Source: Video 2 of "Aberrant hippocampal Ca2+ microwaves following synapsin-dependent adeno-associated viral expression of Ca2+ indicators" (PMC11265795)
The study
The authors use in vivo two-photon imaging in mice to examine neuronal calcium activity after genetically encoded calcium indicators are delivered by adeno-associated virus (AAV), comparing brain regions, times after injection, virus doses, indicators and laboratories.

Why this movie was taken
It shows the pyramidal cell layer (stratum pyramidale) of CA1, about 100 µm below the hippocampal surface, for comparison with another CA1 layer and an earlier time point. The mouse is about 3 months old and carries Scn2a A263V, a model of genetic epilepsy; it was imaged about 7 weeks after injection of AAV1 carrying GCaMP6s under the synapsin promoter. Single greyscale panel: GCaMP6s fluorescence, brighter when calcium rises. Excitation 940 nm; field about 450 x 450 µm. Acquired at 15 frames/s and played at 5x speed; no clock or scale bar is visible, and the real interval between the file's frames is not stated.

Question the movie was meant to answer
What does calcium activity in the CA1 pyramidal layer look like, in space and over time, at this stage after virus injection?

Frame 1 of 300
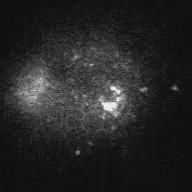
CA1 pyramidal neurons pack their cell bodies into the thin sheet being imaged here, with basal dendrites on one side, apical dendrites on the other and interneurons scattered among them. Action potentials open voltage-gated calcium channels, and GCaMP6s reports the calcium rise with a decay lasting roughly a second, so it follows bursts better than single spikes. In healthy CA1, activity is normally sparse, with scattered cells firing in different places rather than neighbours lighting up as a block. The synapsin promoter drives the indicator in neurons generally, and after seven weeks it has had time to accumulate, adding calcium buffering. The Scn2a A263V sodium-channel variant may also raise excitability, so the movie asks whether the layer still fires sparsely.

At this moment calcium signal is uneven. Most of the layer is dim, with a few isolated soma-sized spots about 10 µm across. One tight group of cells is very bright, its core saturated, and on the opposite side a hazy patch roughly 100 µm wide glows without resolvable somata, perhaps from neuropil or out-of-focus cells rising together. One frame cannot separate active calcium from cells that are permanently bright through heavy expression or poor health; the test is whether these patches fade, persist or move.

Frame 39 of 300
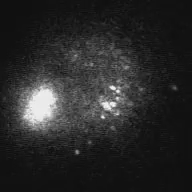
A block of neighbouring neurons and their processes is building a shared calcium rise, unlike the sparse firing expected of healthy CA1. The hazy patch is therefore not fixed heavy expression. While still faint, its centre shifted by roughly 30-40 µm; the signal then climbed steeply and saturated over about 65 by 80 µm. Nearby cells held their positions, so tissue motion does not explain the shift. New territory was recruited as the original edge faded, which suggests a slowly travelling local wave rather than a stationary burst.

No somata can be resolved in the glow, so neuropil or cells just out of focus probably contribute. Sustained local excitation is a plausible driver, but GCaMP6s alone cannot separate firing from calcium released by internal stores. Most of the layer stays dim, which argues against a seizure across the field.

Across the layer, the bright cluster has dimmed enough to show separate somata, while one cell at its edge has brightened. That group thus carries changing calcium too, though its persistent core may be partly high baseline.

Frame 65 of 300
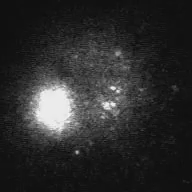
A calcium wave is travelling through the CA1 cell layer. It advances by recruiting neurons and processes on the side facing the bright cluster, and its rear later recovers. The leading edge moves steadily, about 35-40 µm in all, while the rear hardly shifts at first and then clears by 20-30 µm. The active block thus grows to roughly 75 by 100 µm before moving on. Cells elsewhere hold position, supporting the earlier reading of a travelling wave over tissue motion.

The smooth, contiguous advance suggests that active tissue excites its immediate neighbours, perhaps through local synapses, extracellular potassium or glutamate; these frames cannot tell which. Saturation hides the peak and any somata inside.

The wave has not reached the cluster, yet the cluster keeps dimming: two cells fade and the bright area of its lower core shrinks by about a third. That weakens the idea of a fixed high baseline there and fits calcium decaying after activity that may have begun before the movie. Only the upper cell stays near saturation, so its state cannot be read. A distant soma brightens late, so ordinary single-cell activity continues beside the wave and the event remains local.

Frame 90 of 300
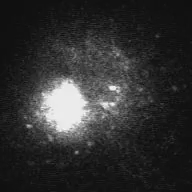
The wave keeps recruiting neurons on its leading side faster than those behind it recover. Its front advances steadily by about 35 µm, as in the last interval, while its rear clears about 20 µm, so the saturated block now spans about 100 by 120 µm. The rear breaks into brighter grains, and a soma-sized spot emerges from the haze behind it and stays bright. This suggests that cell bodies contribute and recover unevenly, although that cell may have become active independently.

The real frame interval is unknown, but plausible values (1/15-1/3 s) put the front at roughly 4-20 µm/s. That is far slower than epileptiform spikes in hippocampal slices, about 0.1 m/s, or even their slow-moving source, about 0.01 m/s (PMC5784157), and below classic spreading depolarization at 2-5 mm/min, or 33-83 µm/s (PMC5993812). Something slower, perhaps extracellular build-up or a rising local excitability threshold being crossed, probably sets the pace.

The front is now about 35 µm from the cluster, whose cells change independently: one brightens as the pair below dims. The distant soma also fades, as a single-cell transient would.

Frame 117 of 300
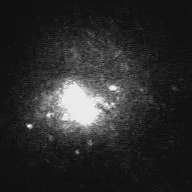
The calcium wave keeps its pace, but recovery now outruns recruitment: its front advances another 30-35 µm while its rear clears about 40 µm, so the saturated block shrinks. The advance is also lopsided, faster toward the cluster's lower cells than along the flank facing its upper, persistently bright cell, so tissue probably differs in how readily it is recruited.

As the rear recedes, a few soma-sized spots stay bright at fixed positions while the haze around them fades. This strengthens the case that individual neurons take part and clear calcium at different rates. The rear does not reignite, perhaps because cells there are temporarily refractory through potassium currents, inhibition or depleted stores.

Late in the interval, granular signal fills the gap beside the cluster's lower pair, so the wave is just reaching it. The lone soma well behind the wave brightens further as nearby tissue dims, suggesting its own ongoing activity.

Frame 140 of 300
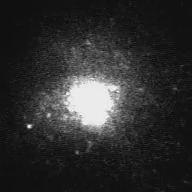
The wave has now recruited the cluster's lower cells, and the territory that lagged has caught up. A tongue of high calcium reaches the lower pair first. The notches beside it then fill, and the pair is lost in saturation, so its own response can't be followed. The leading point keeps its pace at about 30 µm, but the flank facing the upper bright cell advances roughly 55 µm, leaving a rounded front at that cell's edge. This refines the earlier idea of uneven excitability: the lagging tissue was delayed, not resistant, and was probably driven by active tissue on two sides.

Behind the front, the rear clears only 15-25 µm, so the block grows again to about 105 µm across. One soma at the rear fades while two farther back stay bright, consistent with cell-by-cell recovery. The side edges hardly move, so the wave is directional rather than spreading radially. The upper cell was already near saturation, so its recruitment remains uncertain.

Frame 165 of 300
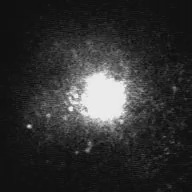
The wave has spread over the whole cluster without stalling. Tissue around the persistently bright upper cell fills in first, and by mid-interval that cell is lost in saturation. The front continues about 25-30 µm, close to its earlier pace. Recovery roughly matches it, with the rear clearing about 20-30 µm, so the block stays just over 100 µm across.

The wave's course also shifts: the tongue that reached the lower cells first withdraws 10-15 µm, while the opposite flank gains 15-20 µm. Side edges can therefore move, refining the last note, and local excitability and recovery probably help steer the wave.

Behind it, several soma-sized spots emerge at fixed positions and stay bright as the material between them dims, so many neighbouring cell bodies take part; their calcium probably outlasts that of the surrounding processes, though brighter baseline labelling could contribute.

Beyond the front, up to roughly 100 µm into otherwise dim tissue, a fine-grained signal rises during this interval. Its thread-like texture suggests dendrites or axons, perhaps belonging to recruited cells, rather than scattered light alone; they may carry activity past the wave's edge. Well outside the wave, a soma beside a short process brightens separately.

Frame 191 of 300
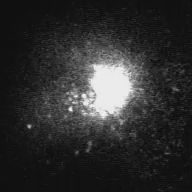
The wave is turning, recruiting tissue mainly on one flank while recovering behind and along the opposite side. On its original heading the front gains only about 10-15 µm, slower than before, but between that heading and the favoured flank it advances roughly 25-30 µm. The rear clears about 25-30 µm, and the opposite flank withdraws by up to 15 µm. The steady forward pace reported earlier therefore no longer holds. This continues the sideways drift seen in the last interval, probably because local excitability and connectivity favour one side, although recovery of the other side also shifts the outline.

As the rear recedes, closely packed somata emerge one after another next to those exposed earlier, and gaps between them darken first. This strengthens the evidence that many adjacent cell bodies take part and clear calcium more slowly than surrounding processes. Cells exposed earlier remain visible, some dimmer, and the recovered tissue does not reignite, consistent with a refractory period. The distant lone soma stays visible but keeps dimming, like a slow single-cell transient. The fine processes beyond the front stay bright.

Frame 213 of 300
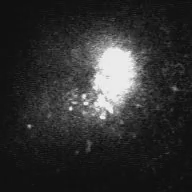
The calcium wave has largely completed its turn and is now recruiting neurons mainly on the flank it favoured in the last interval. That front advances about 40 µm, at least as fast as the wave's earlier pace, while the original heading gains only about 10 µm. The slowing seen before was therefore a change of course rather than the wave running down, probably because excitable tissue remained on that side.

Recovery is patchy. A small gap opens inside the saturated block, persists and widens at one place, then leaves an irregular group of bright somata nearly detached. This is the site of the original cluster's lower core. Its cells were dimming before the wave arrived, so slow clearance of newly raised calcium probably explains their brightness better than a fixed high baseline. A second, tiny dim spot appears deeper in the block, perhaps another site of early recovery.

Farther back, a few somata stay bright while others fade, and no block of this territory reignites. One soma just below the old core, however, had been dimming since the wave left it and brightens again within a few frames late in the interval, while its surroundings stay level. Recovered tissue can thus be quiet as a group while a single cell becomes active.

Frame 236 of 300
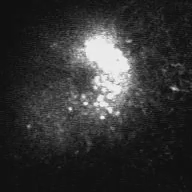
The calcium wave has curved further and now runs partly back toward the side it came from, recruiting neurons around a dim pocket. Its outer tip advances about 45 µm and its top edge about 25 µm, while the opposite flank withdraws 15-20 µm. The pocket is mixed: nearly half, nearest the wave's earlier path, was saturated and has recovered, but at least a third was never strongly recruited, although its resting signal resembles that of tissue that was. Refractory neighbours alone therefore cannot explain the bend; less excitable tissue inside the curve probably contributes. A full rotation has not been seen.

Behind the front, a large area falls out of saturation and resolves into packed, soma-sized spots with dark gaps, strong evidence that many cell bodies share the event. The tiny dim spot noted earlier multiplies and joins these gaps, supporting early local recovery there. A soma beside the old cluster brightens sharply from about frame 226 while its surroundings barely change, then starts to fade, so this is new single-cell activity.

Far behind, near the lone soma, a faint diffuse glow rises late, with a thin streak in it that may be a neuron's process. Beyond the wave's outer flank, a distant soma and the fine processes around it also brighten, so activity reaches farther than the saturated block.

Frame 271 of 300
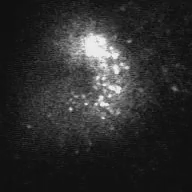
The wave is losing its balance between recruitment and recovery: neurons keep dropping out behind it while almost none join at the saturated front. The tip that gained about 45 µm last interval now nearly holds its place, and the top edge gains only about 10 µm early on before stopping. Meanwhile the trailing half falls out of saturation, and the block shrinks from about 100 µm long to a core of roughly 50 µm with a ragged tail.

That tail breaks into somata, with gaps opening first and cell bodies staying bright, and small dim spots appear late inside the core. The tissue just ahead was not recruited earlier in the movie, so refractoriness from this wave does not explain the slowing. It may be less excitable, the drive may have weakened, or the active cells may lie out of the focal plane.

Ahead of the front, the hazy glow holds still until mid-interval and then spreads outward by roughly 30 µm without saturating, so weak recruitment, perhaps of processes or out-of-focus cells, continues. The dim pocket stays unfilled, which weakens the idea of a rotating wave. The faint glow near the lone soma fades back within about 15 frames rather than building into a second wave, so recovered tissue mostly remains quiet.

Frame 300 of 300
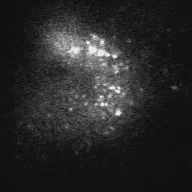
The wave's intense core is dissolving into individual recovering neurons, although weaker recruitment continues ahead of it. Saturated tissue breaks into a short row of somata with a few more above it, and the gaps darken while the cell bodies stay bright. This fits slower calcium clearance or higher baseline labelling in somata than in the surrounding processes.

About 40 µm ahead of the core's centre, a compact spot, probably one or a few cells, brightens early and persists. The diffuse glow around it first strengthens; then its crest moves outward and dims while its outer edge gains about 35 µm, without saturating. That advance, a little over 1 µm per frame, is close to the wave's earlier pace. A front has therefore not stopped: it may be recruiting fewer cells, or it may be leaving the focal plane where the cell layer curves, which would also blur the somata. Its end isn't established.

In long-recovered territory, one soma brightens abruptly in the last ten frames while its neighbours keep fading. It is the same cell that flared alone around frame 230, so repeated single-cell activity returns without restarting the wave. The dim pocket sees no returning front, so no full rotation is shown.

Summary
CA1 pyramidal neurons normally fire sparsely, and GCaMP6s reports their calcium in bursts. Here a local calcium wave crossed the layer by recruiting adjacent tissue at its front while tissue behind it recovered. At frame 1 it was a hazy glow beside quieter tissue; by frame 90 it was a saturated block about 100 by 120 µm, advancing 30-40 µm per 25 frames or so. It reached the bright cluster's lower cells by frame 140 and covered the cluster by frame 165, as fine processes beyond the front also brightened. It then turned toward one flank (frames 191-213) and curved back toward its side of origin (frame 236). Saturated recruitment slowed by frame 271, and by frame 300 the core had broken into separate somata while a weaker glow moved on ahead. Gaps darkened before cell bodies, showing that many neighbouring neurons took part. Recovered tissue stayed quiet as a block, though at least two single somata became active again. Real durations are unknown because the frame interval isn't stated; the mechanism and the wave's end also remain open.

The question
The movie answers clearly for this field, but only partly for the stage in general. Calcium activity in the pyramidal layer is dominated by one slow, contiguous wave, active over roughly 100 µm at a time, that follows a curved path and leaves somata to recover individually. Frames 90, 165 and 213 show the moving block; frame 300 shows the recovering cells along its route. Separate single-cell activity continues elsewhere. The wave isn't a field-wide seizure, although GCaMP6s cannot by itself exclude local epileptiform firing.

The paper's other movies add context. At about two weeks, an Scn2a A263V mouse mostly shows scattered single cells, but also a smaller, weaker moving patch and a passing haze, so local events can occur by then. In stratum oriens at about seven weeks, in this model, a moving bright front spreads through processes. A wild-type mouse at about four weeks shows repeated waves like this one, so the Scn2a variant isn't required. None of these movies lacks the viral indicator, so they can't separate virus, indicator and surgery as causes, and single examples don't show how often waves occur.

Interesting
The wave bends around a dim pocket without entering it again (frames 213-300). Nearly half the pocket had been saturated and recovered, but at least a third was never strongly recruited despite a similar resting signal. Refractory tissue may steer the wave, but low local excitability or connectivity is probably needed too. The path is clear, the cause uncertain. In the wild-type movie, tissue was invaded again roughly 75-135 frames after it recovered, so refractoriness seems temporary. Longer imaging across repeated waves, with stimulation of the pocket, would test this.

The front is smooth and slow, probably 4-20 µm/s if the assumed frame intervals hold, below spreading depolarization at 33-83 µm/s (PMC5993812). Local build-up of potassium or glutamate, or store release, could set the pace; confidence is low. Imaging with local field potential, potassium or glutamate recordings, and blocking spikes or store release, would separate these.

Somata stay bright after the gaps between them dim, and one in recovered territory flares near frame 230 and again near the end. Slower somatic clearance is plausible, though baseline labelling could contribute; the lower cluster's large decline before and after the wave argues against a fixed baseline there. The repeated flares make returning single-cell activity fairly secure, though not whether spikes drive it. A calcium-insensitive structural marker, lower excitation to avoid saturation and targeted electrophysiology would test both.

